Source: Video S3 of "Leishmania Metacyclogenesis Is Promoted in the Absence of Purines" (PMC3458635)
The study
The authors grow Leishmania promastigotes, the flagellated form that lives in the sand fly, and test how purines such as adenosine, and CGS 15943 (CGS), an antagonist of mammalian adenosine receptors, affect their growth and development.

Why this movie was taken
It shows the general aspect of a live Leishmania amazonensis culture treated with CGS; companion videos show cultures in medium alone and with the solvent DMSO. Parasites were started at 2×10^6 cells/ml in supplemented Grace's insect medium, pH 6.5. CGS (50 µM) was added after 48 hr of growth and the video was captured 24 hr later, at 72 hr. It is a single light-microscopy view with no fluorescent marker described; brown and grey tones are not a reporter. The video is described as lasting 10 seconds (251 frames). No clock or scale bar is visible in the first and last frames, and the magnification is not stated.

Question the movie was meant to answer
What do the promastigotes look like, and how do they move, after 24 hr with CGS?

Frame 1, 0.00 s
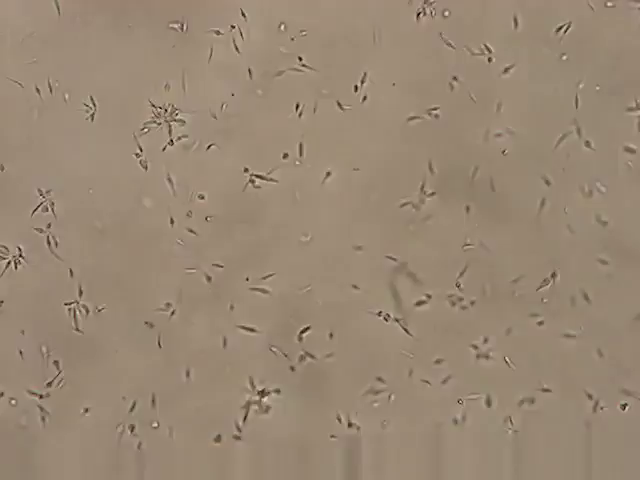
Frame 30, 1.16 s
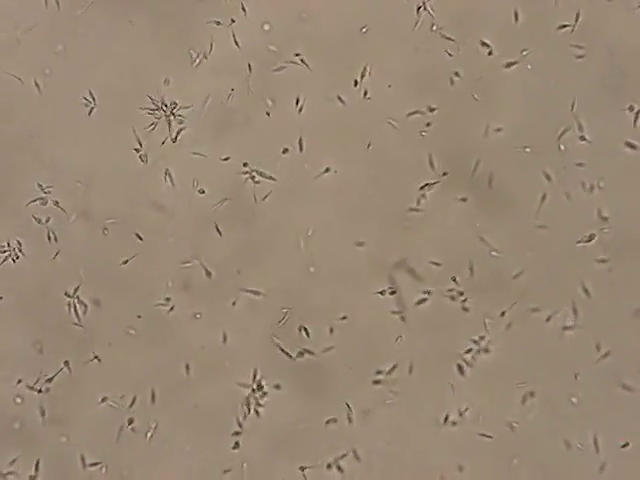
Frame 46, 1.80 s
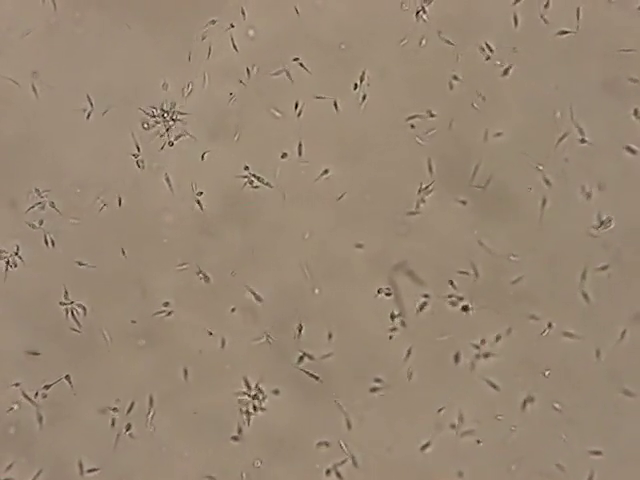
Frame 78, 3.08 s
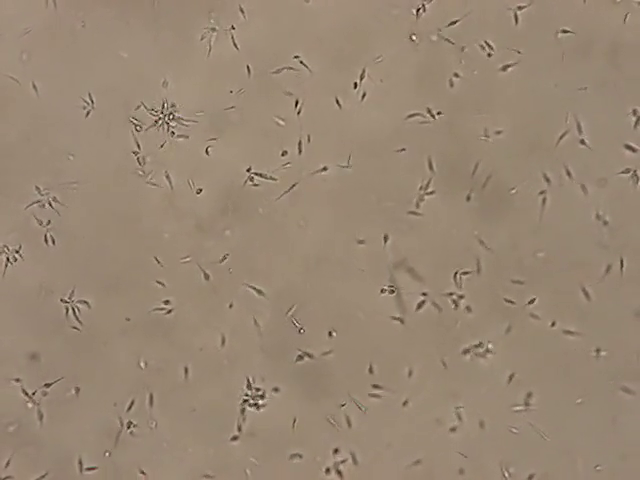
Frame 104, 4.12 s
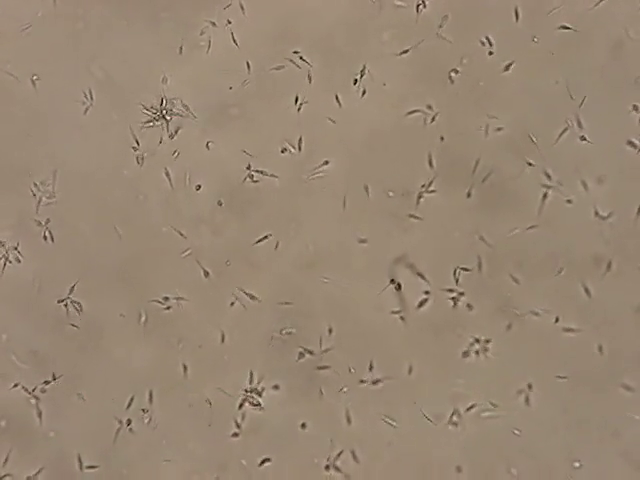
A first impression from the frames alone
CGS culture has shorter bodies but more and faster directed swimmers. From the earlier comparison in my summary: about 16-24% of tracked cells swim directionally with CGS against about 2-5% in controls, the median outline is about a quarter shorter, and swimmers are about 1.4 times faster; medium and DMSO look alike. In this movie, vigorous short and slender swimmers are visible throughout. Established: metacyclic forms are generally smaller and faster than procyclics. Inference: CGS may push cells toward a metacyclic-like state, release them from sticking, or select survivors. Faster swimming together with shortening is not what simple toxicity predicts. One field per condition limits this to an association.

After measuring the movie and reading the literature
CGS cultures hold more small fast-swimming parasites
In the one movie of Leishmania treated with CGS, about five to nine times more parasites swim in a directed way than in the two control movies, and those swimmers are faster and somewhat shorter, as the paper itself points out.

Leishmania promastigotes mature in the sand fly into metacyclics: small, long-flagellated, fast cells that infect mammals. The first reader reported that a CGS-treated culture has more, faster and shorter directed swimmers than medium or DMSO cultures, and suggested a metacyclic-like shift.

First, the limits. There is one CGS movie and one of each control, so nothing can be replicated. There is no scale, no stage marker and no measure of flagellum length.

The swimming part is clear. After removing camera shake, identical tracking gave 200 directed tracks with CGS, 25 in medium and 13 in DMSO; shuffling the frames left 4, 0 and 0. Because one cell can yield several tracks, I also counted swimmers present at the same moment: 22-47 with CGS, 3-10 in medium and 0-7 in DMSO, ranges that never overlap. That is about 18% against 2-3% of segmented objects. Swimmers are 1.45 to 1.6 times faster than in medium, depending on the rule. Headings are isotropic and follow the body axis, so this is swimming, not flow. Artificial swimmers, bright or faint, were found equally well in all movies.

The length part is weaker than stated. Faint cells read short at a fixed threshold. With a contrast-independent outline, CGS swimmers are about 15% shorter (197 against 35 tracks, p=0.004), and 9.3 against 11.5 px among high-contrast swimmers. Single-frame snapshots reach significance in only one of three. CGS swimmers also look slightly wider, so focus or tilt may contribute. For the whole population, shortening runs from 4 to 20% depending on threshold and control, not a quarter.

The interpretation is the paper's own. This video's legend says to note the fast moving small parasites. The Results describe more highly motile, short-bodied, long-flagellated cells, with 6-25% metacyclics against 1-3%. Complement resistance, lower midgut binding, META-1 and infectivity support it, as does reversal by adenosine, adenine or inosine; unchanged viability argues against toxicity. That the swimmers tracked are those metacyclics is inferred. Release from sticking may contribute.

Elsewhere, L. mexicana metacyclics swim 1.6 times faster than procyclics. Purine starvation of L. amazonensis gave motile but long slender cells, a contrast between papers that was not tested here.

What remains new is only numbers for swimming. Star-shaped clumps in the CGS field are unmentioned in the text but rest on one field. The finding is real, already stated in the source paper, and of low novelty.

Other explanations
(1) Less adhesion releases already motile cells. For: reduced midgut binding in the paper (Fig 2E). Against: does not by itself predict shorter or faster swimmers; many CGS cells stay stuck or clumped. Main cause 0.08. (2) Imaging (zoom, focus, contrast, tracker). For: faint cells read short at a fixed threshold, CGS swimmers have lower contrast (38 against 52) and are wider, no scale bar. Against: half-height and contrast-matched lengths still differ; recall is equal; the V-shaped optical mark has a similar arm length by eye, though it does not prove the same objective. It cannot plausibly explain the swimmer count. As the explanation of the whole finding 0.03; of the length part alone about 0.2. (3) A lucky field or local density: object counts are similar, but n=1; 0.05. (4) Toxicity or survivor selection: viability is unchanged (Fig 1B) and purines reverse the effect; 0.02. (5) Flow or drift: excluded.

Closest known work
PMC3458635 (opened): the source and nearest paper; states the same finding in words with metacyclic percentages; what is left here is only numbers for swimmers, speed and length from its own videos. PMC8238501 (opened, passages): L. mexicana metacyclics swim at 29.5 against 18.3 um/s for procyclics, ratio 1.6; same direction; differs in species, 3D holography and no CGS. PMC6435199 (opened, passages): purine-starved L. amazonensis keep or increase motility but become long, slender and nectomonad-like, so shape differs; cites the source for CGS. PMC8794473 (opened, passages): searched for rosettes, nothing usable. PMC4324811 and PMC9483143 (abstract only, not opened): metacyclics scored by size in L. amazonensis, and culture conditions promoting metacyclics.

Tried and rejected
Flow (isotropic, body-aligned headings). False links (shuffled control 4, 0, 0). Missed swimmers in controls (injected recall equal, including faint ones). Zoom change (mark similar, cells shorter but not narrower; not conclusive). My own fixed-threshold swimmer length of -20% was replaced, because contrast biases it, by -15% from half-height outlines. Track-level p-values for length were not relied on, since snapshots gave p=0.017, 0.085 and 0.39. Speed-shortness link across cells: weak in CGS (rho -0.32), not significant and of opposite sign in controls; not used. Duplicate frames: none; frame 1 has a decoding defect. Clumps not pursued: counts 1, 0, 0. A first registration script failed.

